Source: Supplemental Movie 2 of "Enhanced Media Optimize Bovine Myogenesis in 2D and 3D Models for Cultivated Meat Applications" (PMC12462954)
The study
The authors derive myoblast lines (muscle progenitors) from several cow muscles and compare a conventional low-serum differentiation medium with media containing small molecules, in flat cultures and in 3D muscle rings.

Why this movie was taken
It is one of three movies of flat cultures, one per differentiation medium. It shows myotubes (elongated multinucleated muscle cells) derived from myoblasts of an abdominal muscle (M. obliquus externus abdominis, "MA"). The medium is "iFRhi": 10% serum, 10% serum replacement and bFGF, plus 20 µM Forskolin (raises cAMP) and 20 µM RepSox (TGF-β receptor inhibitor). Cultures also contain mononucleated cells. Single greyscale panel that looks like phase contrast, with no fluorescent marker; 97 frames. The related still images are from day 10, but the day of this movie, frame interval and scale are not given.

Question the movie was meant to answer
Do the cells in this medium show any movement during the recording, and if so, which cells, where and with what timing?

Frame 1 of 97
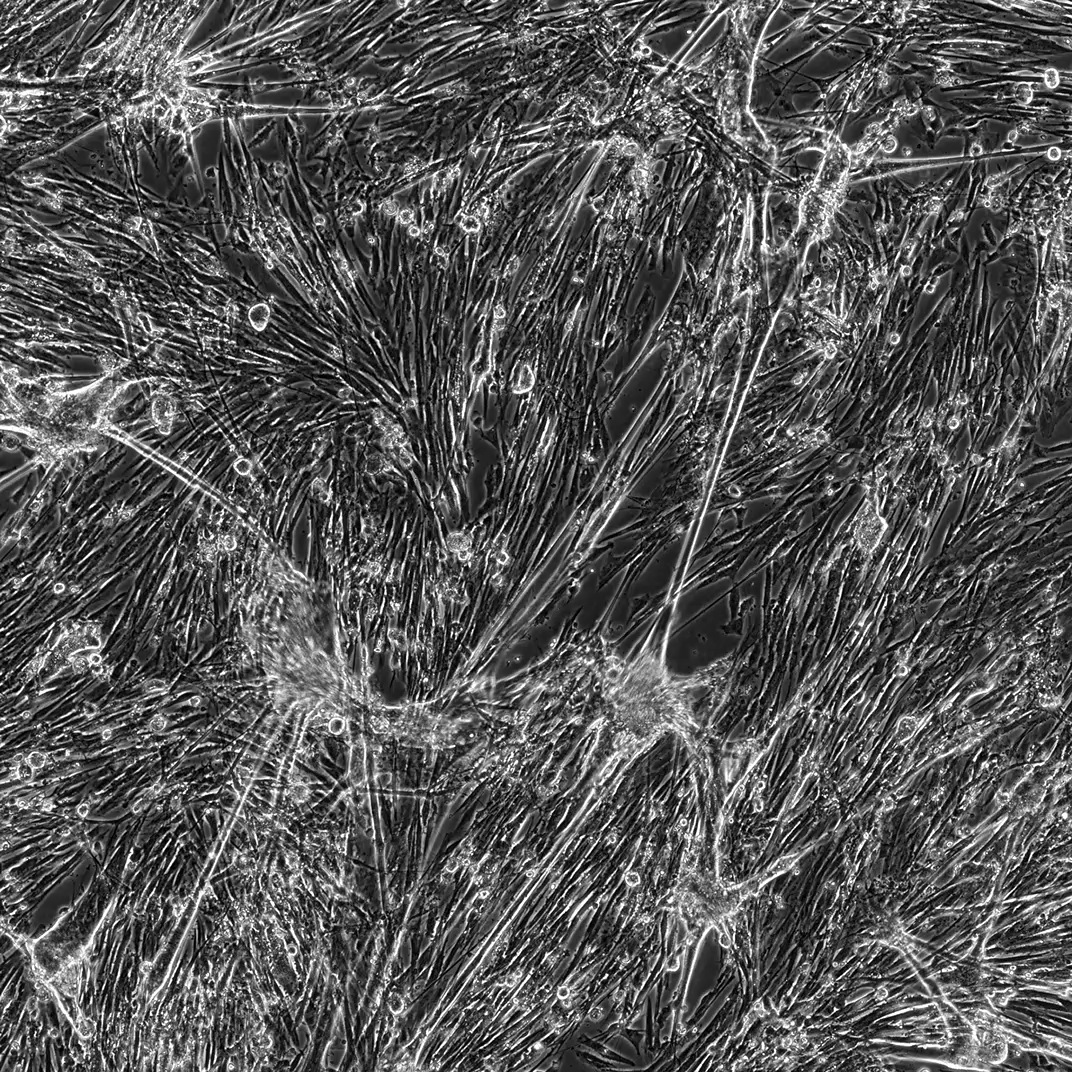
Bovine myoblasts from an abdominal muscle have built a crowded, mechanically connected sheet here, in which fused myotubes share the dish with mononucleated cells. Myoblasts normally leave the cell cycle, align and fuse, and the myotubes then assemble sarcomeres and the membrane and calcium-release machinery that couples excitation to contraction. In chick, mouse and human muscle, TGF-β signalling acts as a brake on fusion [PMC7854724, PMC7854756], so RepSox should lift that brake, while forskolin raises cAMP, which can favour fusion and probably also excitability. The movie asks whether these cells go on to move by themselves: twitching myotubes should shorten and recoil quickly and repeatedly, crawling mononucleated cells should drift slowly, and passive neighbours should be tugged along.

At the start, spindle-shaped cells lie side by side in locally aligned swirls, as crowded myogenic cells do. In places the sheet has gathered into dense, raised clumps, joined by long, straight cables that span cell-poor gaps. Their straightness suggests they are under tension, probably from actomyosin pulling in myotubes and mononucleated cells alike, with the clumps acting as shared anchors. Two central clumps are smeared while the spindle cells beside them are sharp, so they may already be moving within this exposure, although one frame cannot prove a contraction. Rounded, bright cells scattered on top are probably loosely attached or dying. Without a nuclear or myosin marker, I cannot tell every myotube from a bundle of thin cells.

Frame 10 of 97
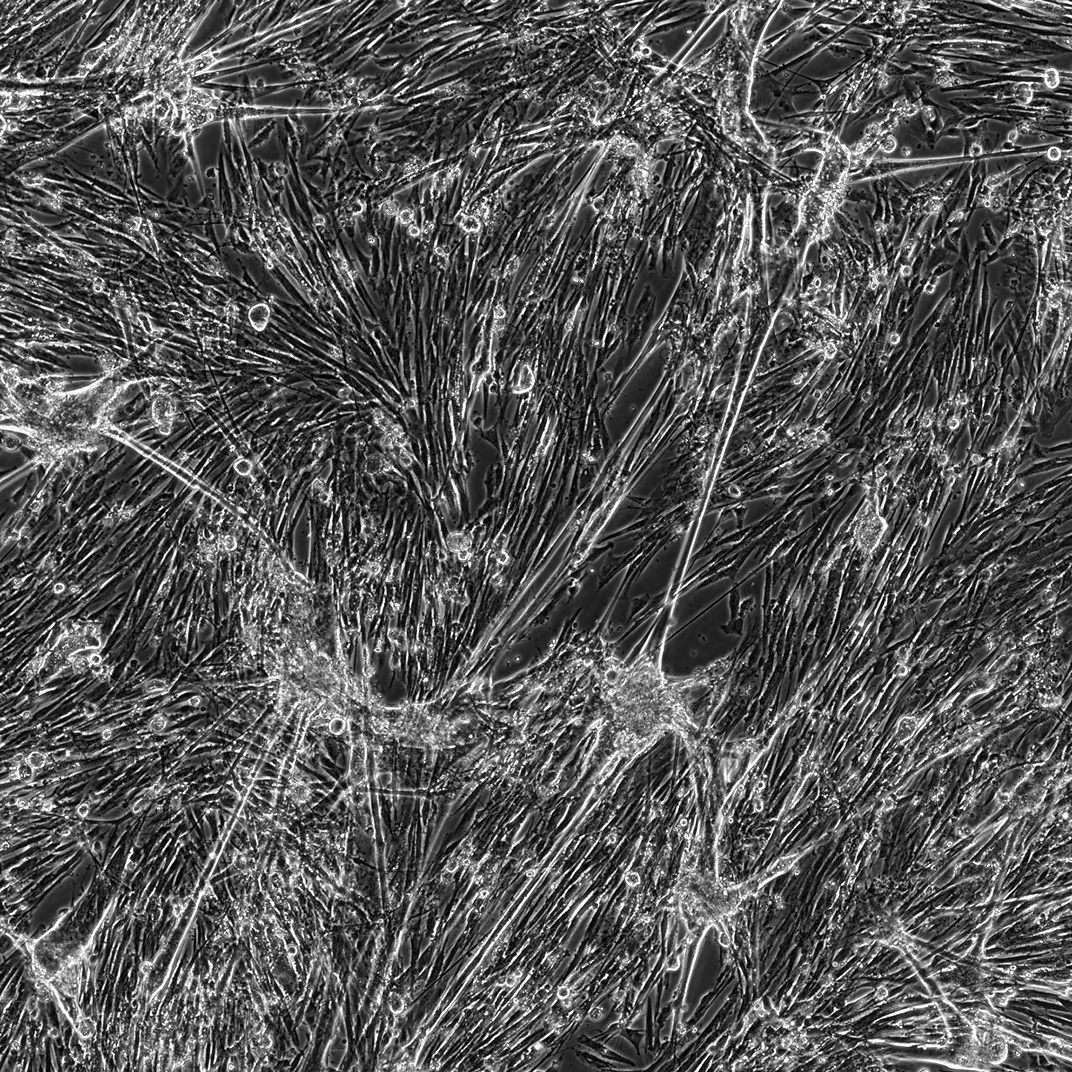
Myotubes joined to the two central clumps are probably twitching fast and repeatedly, and frame 10 catches the tissue in a contracted position. Both clumps smear in one direction at frame 1 and sit sharp, still and farthest apart at frames 3 and 4. They jump toward each other at frame 5, are nearly back at frame 6, smear again at 7 and 9, and by frame 10 are crisp but clearly drawn together. The upper edge of the clump at the foot of the long cable has then moved by about 0.7% of the field's width. The surrounding spindle cells stay sharp and in place, which argues against stage shake or a focus change.

The still, wide-apart position is probably the relaxed one, so the approach is active sarcomere shortening and the return is elastic recoil. Smeared frames probably catch the tissue in mid-stroke, and a crisp frame can show it held short as well as resting. A third clump, at the far end of the long cable, moves in the same frames, so the contracting unit is a network larger than the pair; shared force or shared excitation could link it. A separate clump with radiating cables shifts along those cables between frames 2 and 5 and does not return, so it follows its own course. Most mononucleated cells show no clear displacement. Without the frame interval, the twitch rate is unknown.

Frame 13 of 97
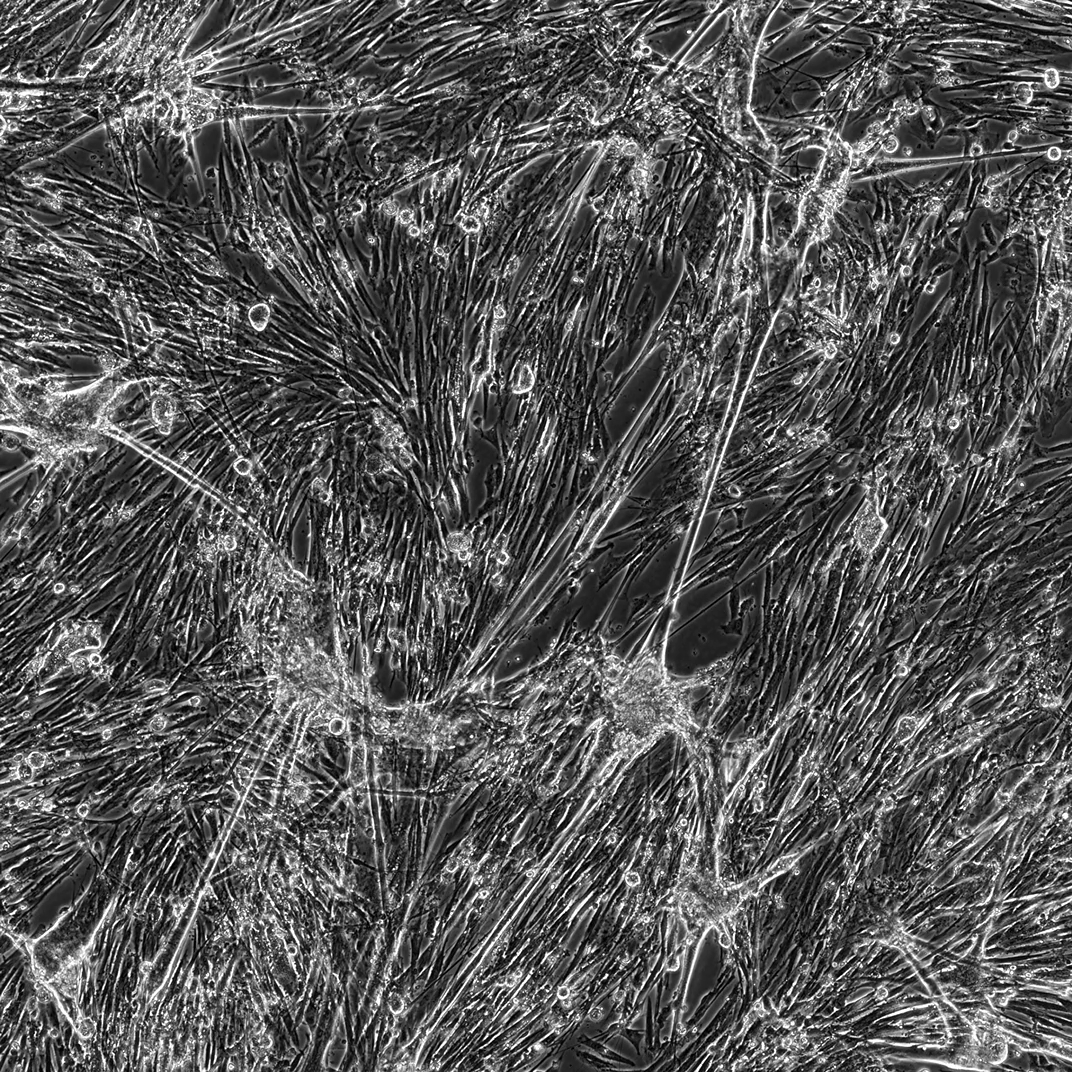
Myotubes around the two central clumps keep twitching through this interval, without a full rest. From the contracted position at frame 10 both clumps let go part of the way at frame 11, draw together again almost fully at frame 12 and slacken once more at frame 13. They stay sharp each time, so a sharp frame here means the tissue was nearly still during the exposure, not that the myotubes were inactive.

At frames 11 and 13 the clumps do not reach the wide-apart position of frames 3 and 4. The next contraction therefore probably starts before calcium has been fully pumped back into the sarcoplasmic reticulum, or some of the fibres stay active. The third clump, at the far end of the long cable, contracts and slackens in the same frames. The cable's foot is carried with its clump, while the cable still spans its gap almost straight and so probably remains under tension. The surrounding spindle cells, including the mononucleated ones, keep their places. An alternation this close to the frame interval may be undersampled, so more twitches could lie between the frames.

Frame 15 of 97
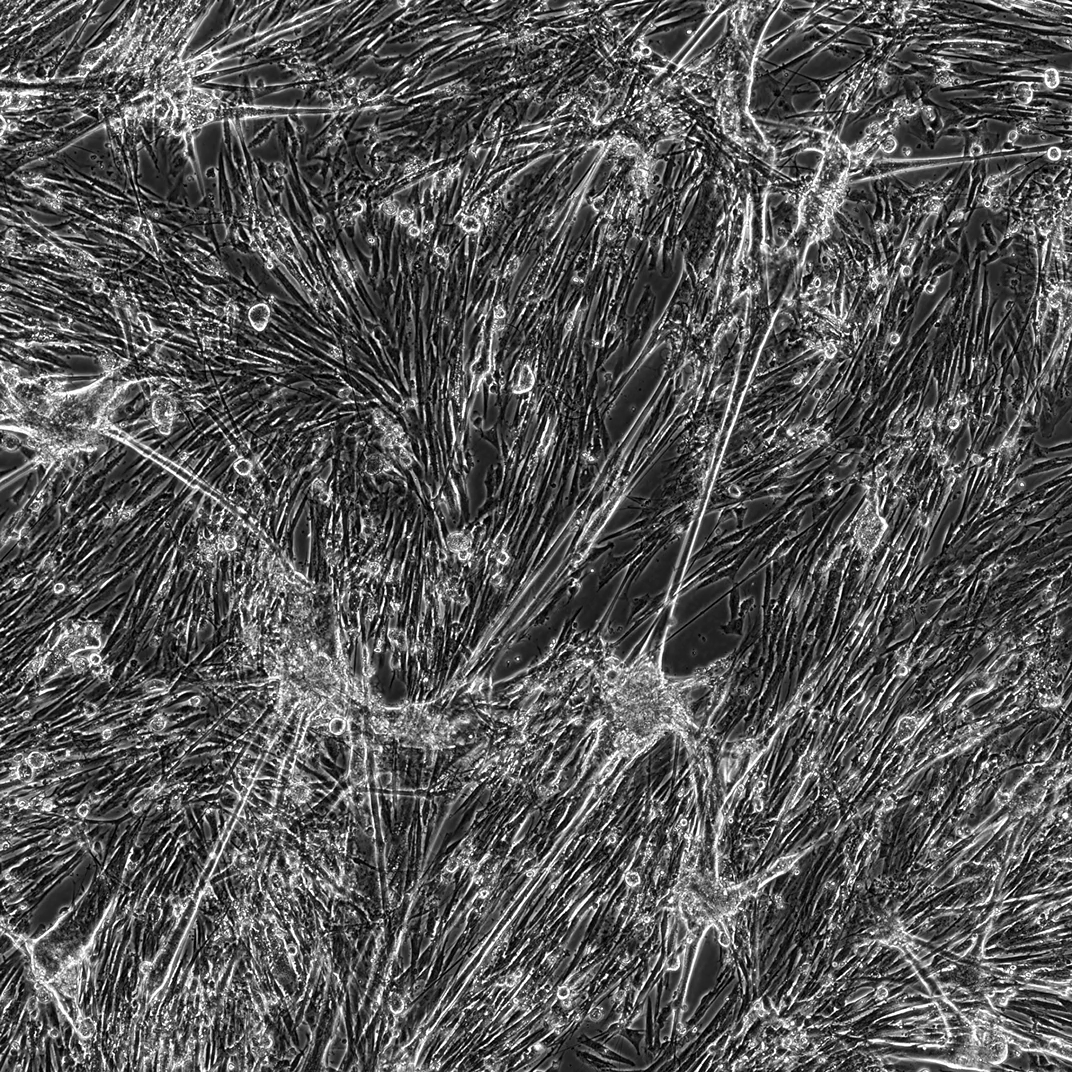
Myotubes joined to the two central clumps contract again and now stay short. From the half-slack state at frame 13 both clumps move together at frame 14, about as far as in the earlier contractions, and remain there at frame 15. The clump at the foot of the long cable carries the cable's attached end with it. The other central clump travels less far but moves toward it in the same frames. Rounded and spindle cells nearby keep their places, so this is local rather than stage drift.

Because both clumps converge at once, shortening within the clumps and the bridging tissue explains the motion better than a fibre relaxing on one outer side. Two successive contracted frames suggest either a contraction held between exposures, as when twitches follow too closely to relax, or separate twitches sampled near their peaks; the frames cannot tell. The cable pivots at its foot but stays nearly straight, consistent with continued tension. Mononucleated cells show no clear crawling.

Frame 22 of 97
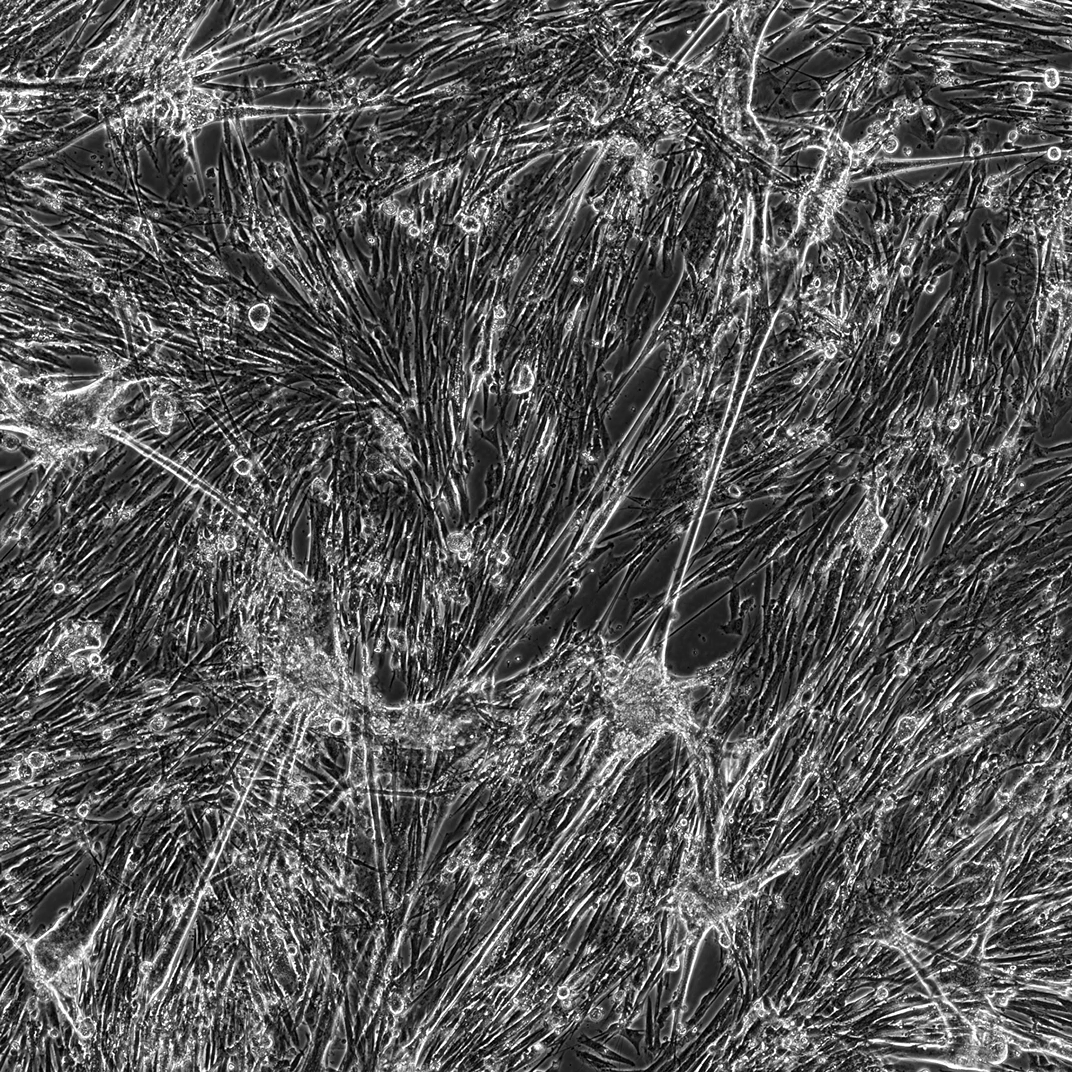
Myotubes around the two central clumps hold a sustained contraction and then partly release it. Both clumps stay drawn together from frame 15 through frame 21, with a modest slackening around frames 17 and 18, and then move apart in a single frame at frame 22. The third clump, at the far end of the long cable, stays displaced over the same stretch and lets go with them. Rounded and spindle cells nearby hold their places, so the tissue itself is moving.

A hold of about seven frames with only a ripple looks like fused twitches or a tetanus-like contraction, in which calcium is released again before the last release has been cleared. Rapid twitching sampled repeatedly near its peak could look the same. The move apart at frame 22 is then relaxation and elastic recoil, not an outward pull, because both clumps return together toward the wide-apart position seen at frames 3 and 4. They do not reach it, so some tension probably persists. The abrupt release argues against steady remodelling or crawling, and most mononucleated cells show no clear migration.

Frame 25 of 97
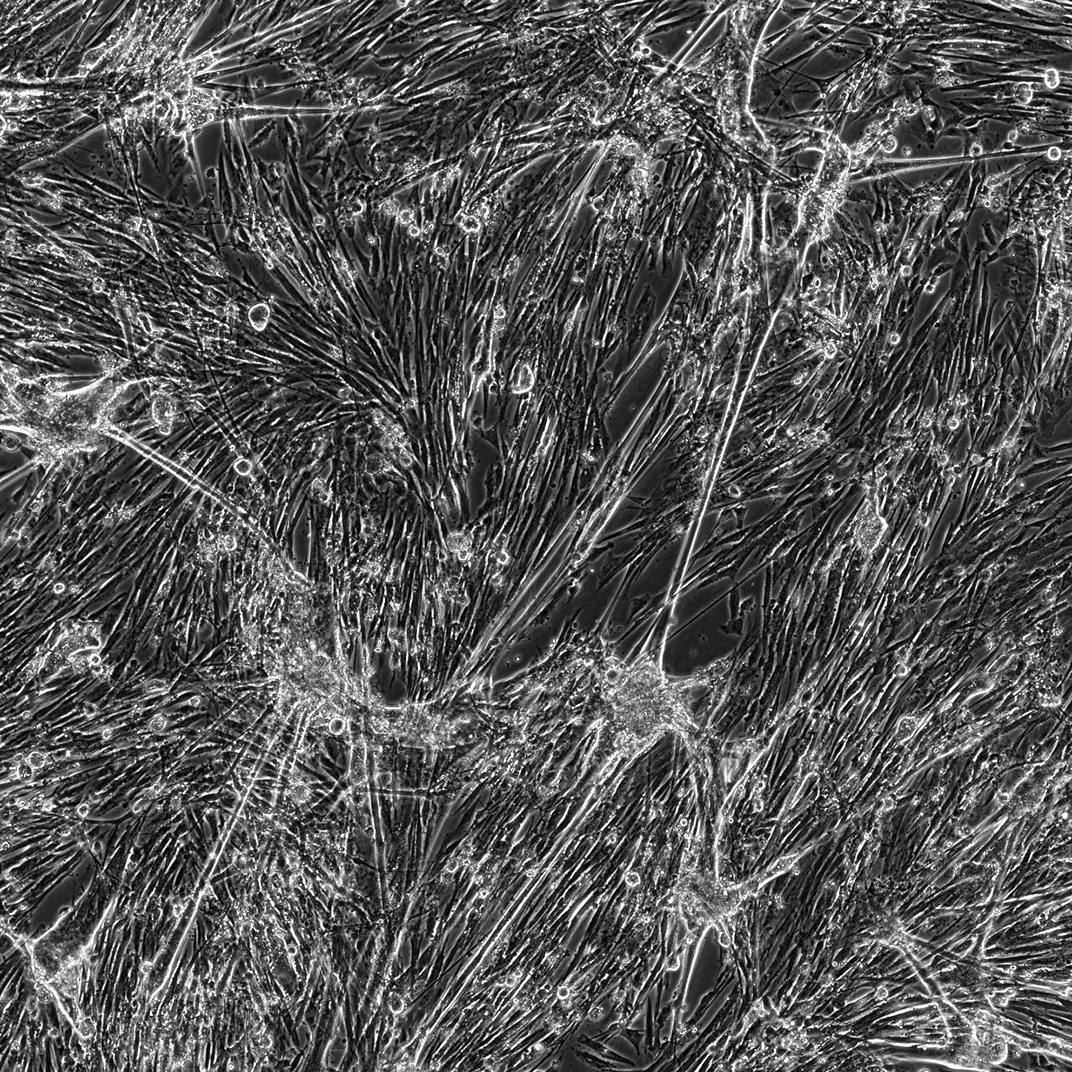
Myotubes across the connected clumps switch from a held contraction to regular alternation. The two central clumps draw together at frame 23, slacken at 24 and draw together again at 25, each time over nearly the same distance. The third clump, at the far end of the long cable, follows the same pattern with a smaller excursion. The nearby rounded cells and the spindle-cell sheet hold their places.

Such reproducible positions fit the same group of myotubes being excited again and again, with calcium release pulling the clumps in and reuptake letting the stretched tissue recoil. The clumps move as a matched pair, which favours a common trigger or a tight mechanical link. They stop short of the fully relaxed position at frame 24, as at frame 22, so relaxation between beats looks incomplete. All of these frames are sharp, so the strokes fall mostly between exposures. A beat every second frame is the simplest reading, but faster twitching sampled at this frame rate would look the same. Mononucleated cells show no clear crawling.

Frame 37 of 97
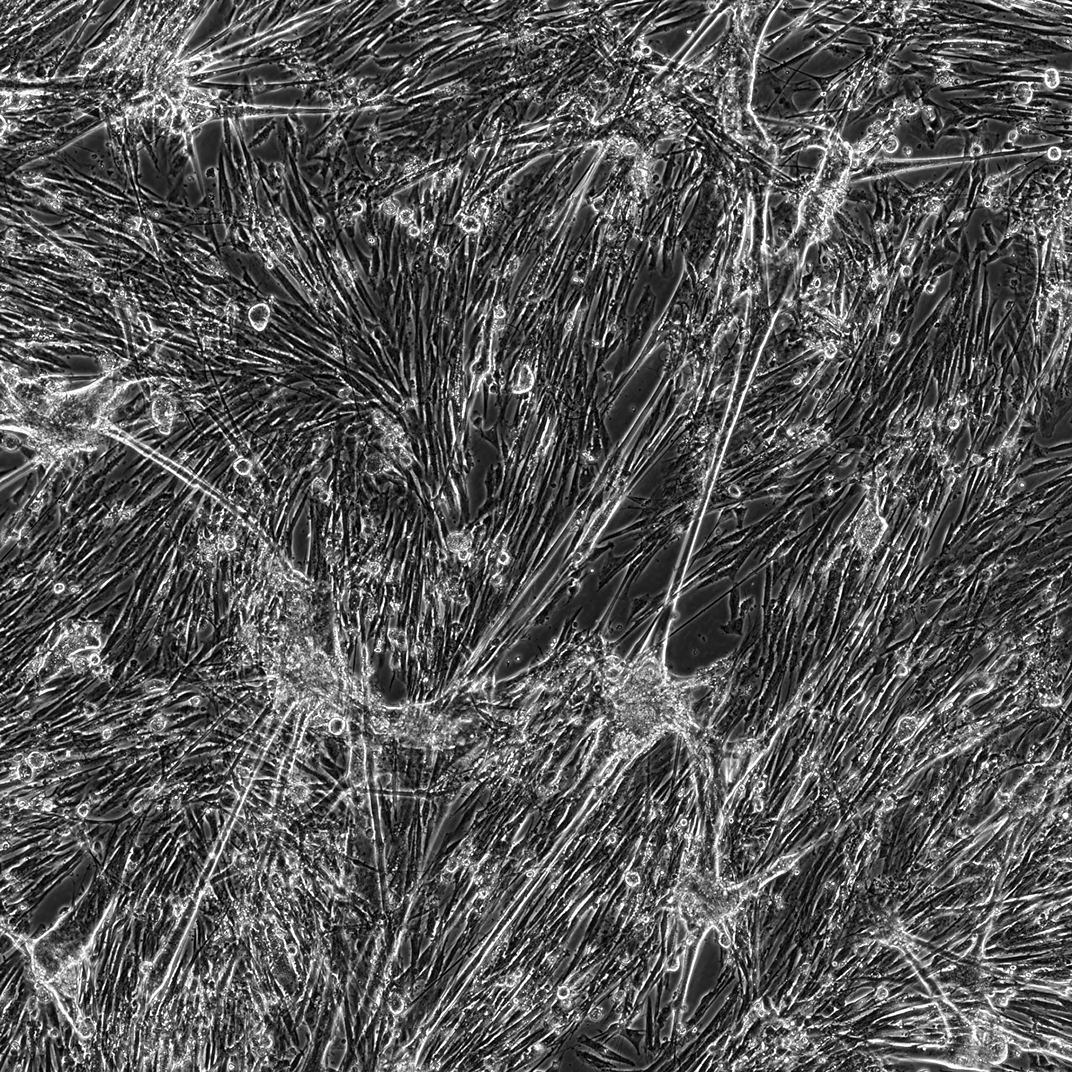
Myotubes linked to the two central clumps go on contracting through most of this interval and only now come close to rest. The clumps alternate between drawn together and partly slack nearly every frame from 25 to 29, dwell between these states around frames 30 and 31, and draw together again at frames 32, 34 and 35. By frame 37 they have moved apart almost to the position of frames 3 and 4. This long bout has run since frame 5 without a full rest, apart from a near return at frame 6. The lean apart at frame 37 is therefore probably relaxation, with calcium cleared and the tissue recoiled, rather than a pull by outer fibres.

A separate clump with radiating cables also lets go here. It has sat displaced along its cables since about frame 5, creeping slightly further; it smears at frame 28 and is largely back by frame 30. Its long hold and single release do not match the beats of the central clumps, so it probably contains myotubes with their own excitation. Rounded and spindle cells stay in place, and mononucleated cells show no clear crawling.

